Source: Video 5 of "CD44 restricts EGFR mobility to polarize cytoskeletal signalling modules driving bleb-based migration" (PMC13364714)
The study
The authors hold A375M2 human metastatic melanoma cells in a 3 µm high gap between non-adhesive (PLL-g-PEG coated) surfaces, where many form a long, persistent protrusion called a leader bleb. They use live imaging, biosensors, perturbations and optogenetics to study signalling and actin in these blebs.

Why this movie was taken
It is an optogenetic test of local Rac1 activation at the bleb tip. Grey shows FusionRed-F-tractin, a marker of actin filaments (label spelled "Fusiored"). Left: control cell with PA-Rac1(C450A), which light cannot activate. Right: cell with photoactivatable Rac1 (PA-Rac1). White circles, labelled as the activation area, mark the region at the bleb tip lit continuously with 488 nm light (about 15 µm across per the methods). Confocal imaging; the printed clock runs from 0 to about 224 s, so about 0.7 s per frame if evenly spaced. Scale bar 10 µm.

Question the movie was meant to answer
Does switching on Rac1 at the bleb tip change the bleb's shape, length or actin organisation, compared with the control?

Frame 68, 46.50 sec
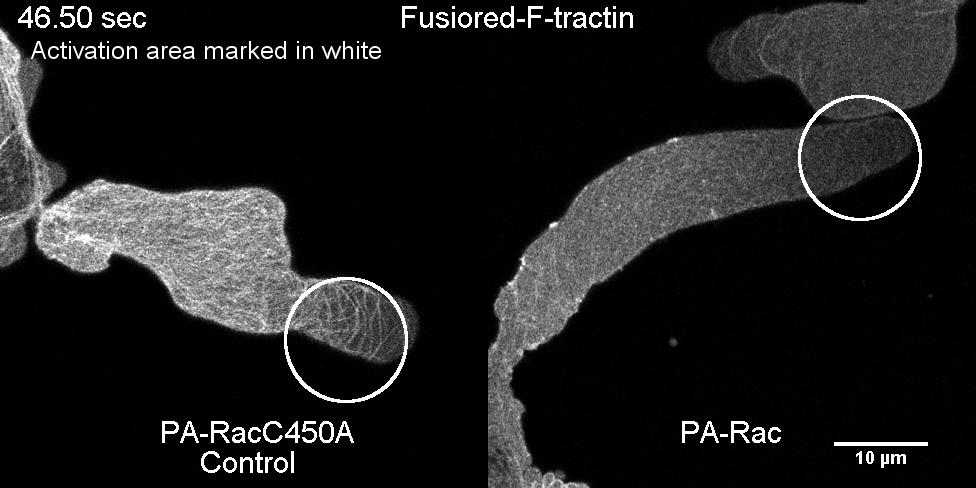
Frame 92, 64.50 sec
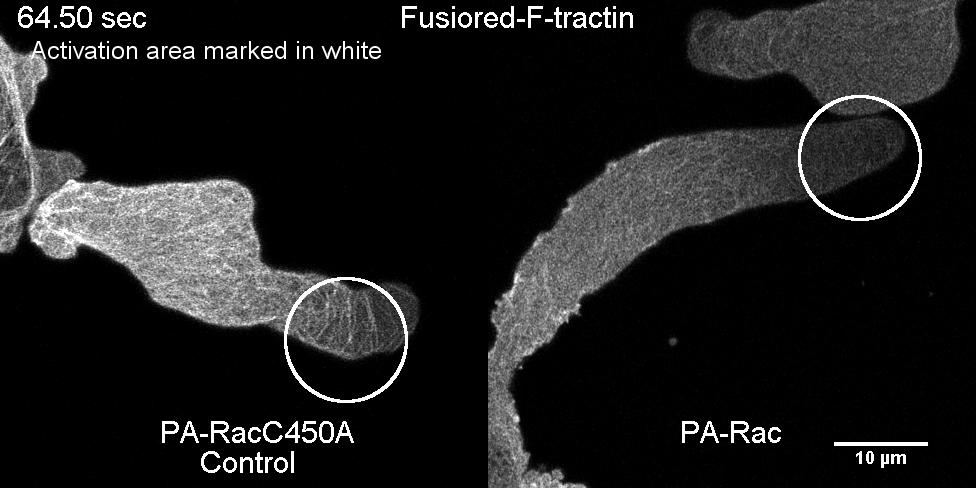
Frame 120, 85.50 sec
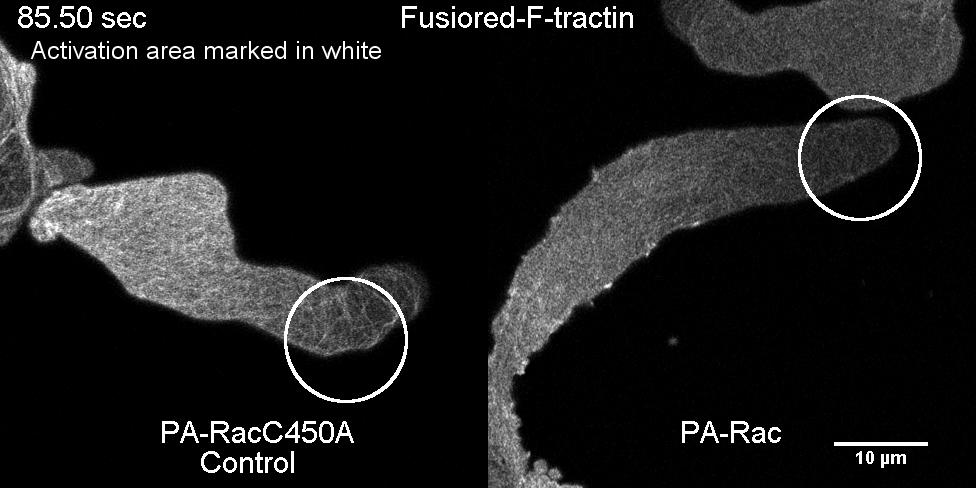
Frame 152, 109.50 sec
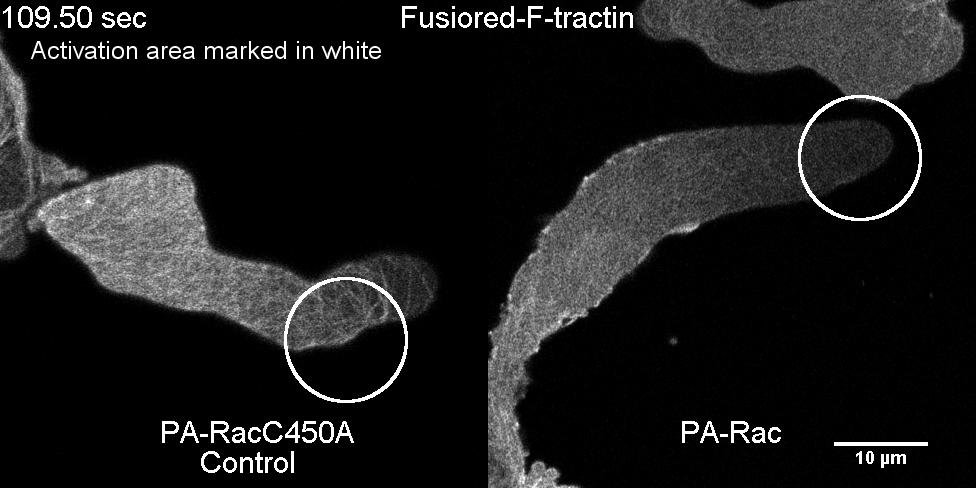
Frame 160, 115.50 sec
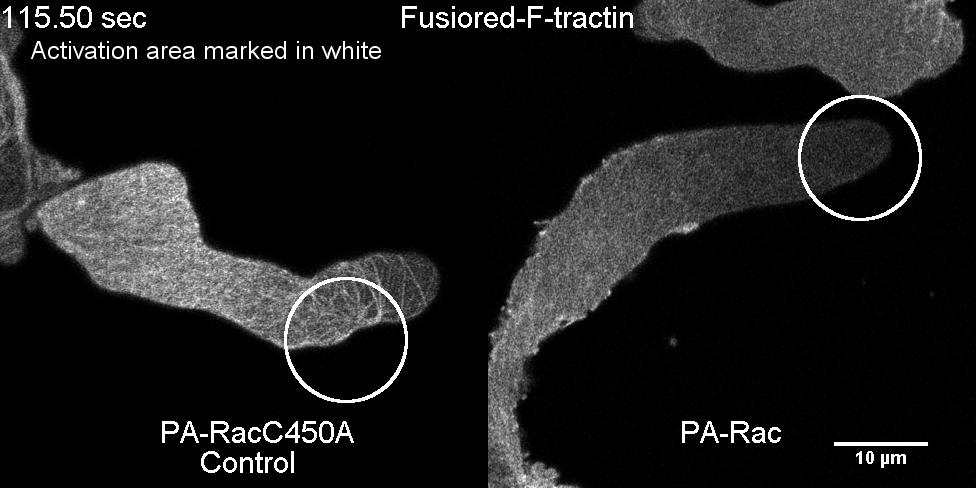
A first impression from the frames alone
F-tractin patches first appear far from the light, near the base, and only later nearer the tip and on the tip rim. Seen: spots appear along the shaft and toward the base from about 39 s, nearer the tip by about 85 s, and on the lit rim only from about 136-160 s. A local Rac1 signal would be expected to act first where it is switched on. Inference: active Rac1 may diffuse away and meet limiting partners mainly at the base, the retracting membrane may slacken and fold there first, or bleaching may hide patches that form at the tip. Each explanation has different consequences for how local this optogenetic signal is.

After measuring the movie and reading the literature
Rac switched on at tip, actin spots elsewhere
In the one cell bleb filmed, light switched on the protein Rac1 only at the tip, yet the first lasting bright actin spots appeared on the unlit rear half and lasting spots at the lit tip came later; why is untested.

This is one PA-Rac1 bleb and one control, with no second PA-Rac1 movie, no Rac sensor and no moved light spot. The order of events can be seen; its cause cannot be tested here.

A leader bleb is polarised opposite to a crawling cell: rear rich in PIP3 and active Rac, tip rich in active RhoA (Fig. 2). Switching on Rac1 at the tip would be expected to build branched actin where light falls, as in PC-3 cells.

In this bleb the first seven lasting F-tractin spots all arise on unlit margins, 18-43 µm from the light's centre, between 38 and 44 s. The lit zone has its first at 73 s and most after 126 s; none of 86 tracks starts between 6.5 and 17 µm. Some spots project outward. The control shows no strong rim brightening at base or mid bleb.

The first reader's order holds only in part. Onset is unrelated to distance (Spearman -0.05), so there is no march from base to tip. With a stricter threshold only one rear track precedes 70 s, the lit zone starts at 89 s, and the most basal zone comes last, at 135 s. Weak untracked detections in the lit zone at 30-45 s match some rear zones, and brief spots occur in the stretch that otherwise looks bare.

Artefacts are not all closed. Proportionally bleached injected spots were detected 73 of 75 times at the tip, but in single frames. Debris brightening shows a focus shift, with a step near onset; the neighbour's rim does not change then. The control had 20 weak late tracks that I did not map by region, and it moved largely out of its light. Retraction had barely begun at 38 s, and rearward drift of 3 µm/min is too slow to bring patches from the tip.

I lean toward active Rac1 leaving the light and meeting a more permissive rear. Reporter bleaching spreads past the circle, and the authors describe cytosolic activation. However, the reporter at 30 µm had not dropped when patches began. Stray blue light, or a mechanical relay such as that known in HL-60 cells, could look the same.

The paper reports 'tiny lamellipodial actin protrusions', and Fig. 3f shows the rear spots at 4 min; it gives no place or order. What is left as new is the timing map in one bleb. If it repeats, a tip-directed stimulus may also be acting on the rear.

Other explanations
1. Stray or out-of-focus 488 nm light activates PA-Rac1 over the whole bleb (about 18%). For: rear onset unrelated to distance. Against: no bleaching at d 30-40 µm by 60 s, though LOV needs far less light than bleaching. Not excluded.
2. Mechanical relay: tip or cortical change slackens, folds or signals to the rear (about 14%). For: margins become ragged; the tip retracts about 5 µm. Against: at 38 s the tip had moved only 46.4 to 46.1 µm. A relay without visible retraction is not excluded.
3. Spontaneous basal ruffling, or patches carried back by flow (about 10%). For: one cell only; 20 weak control tracks not mapped. Against: no strong rim in control base or mid; 3 µm/min moves only 2 µm in 40 s.
4. Bleaching or noise hides earlier tip patches (about 7%). For: untracked tip detections at 30-45 s. Against: injected proportional spots found 73/75 (single frames).
5. Focus change reveals a pre-existing rim (about 6% for onset). For: debris step near 45 s; interior texture fades after about 116 s. Against: neighbour rim unchanged at onset; patches drift and some project outward.

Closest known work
Nearest opened: PMC13364714 (source): same bleb; protrusions and the rear-high Rac gradient are reported. Left as new: only their place and timing, in 1 bleb.
PMC13279283 (opened passages): in HL-60, local opto-Rac raises Rho at the far end by membrane tension, and local opto-Rho raises Rac distally through blebbing and PI3K. Same: effects far from the light. Differs: there Rac is enriched at the light and depleted distally.
PMC4029798 (opened passages): PA-Rac1 in PC-3 gives lamellipodia where lit, and moving the light moves them; the expected local response.
PMC8042924 (opened passages): PA-Rac1 ruffles need continuous light and a threshold; whole-field light, no spatial order.
PMC4659588 (abstract only): Rac1 mobility falls toward the leading edge; relevant, not the same.

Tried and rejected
Base-to-tip wave: tested, no correlation at either threshold. Rim-ratio kymograph alone: circle overlay and touching neighbour corrupt d -3 to 6 µm. Untracked LoG counts: tip spots not separable from shot noise; 12-frame tracks compared with interior tracks used instead. First circle fit hit its search limit, redone. Frames 1-4 are identical title frames; blank control frames 290-292 replaced. Not done: mapping control tracks by region, the same measure on Supplementary Videos 7 and 8, a full-pipeline injection test.

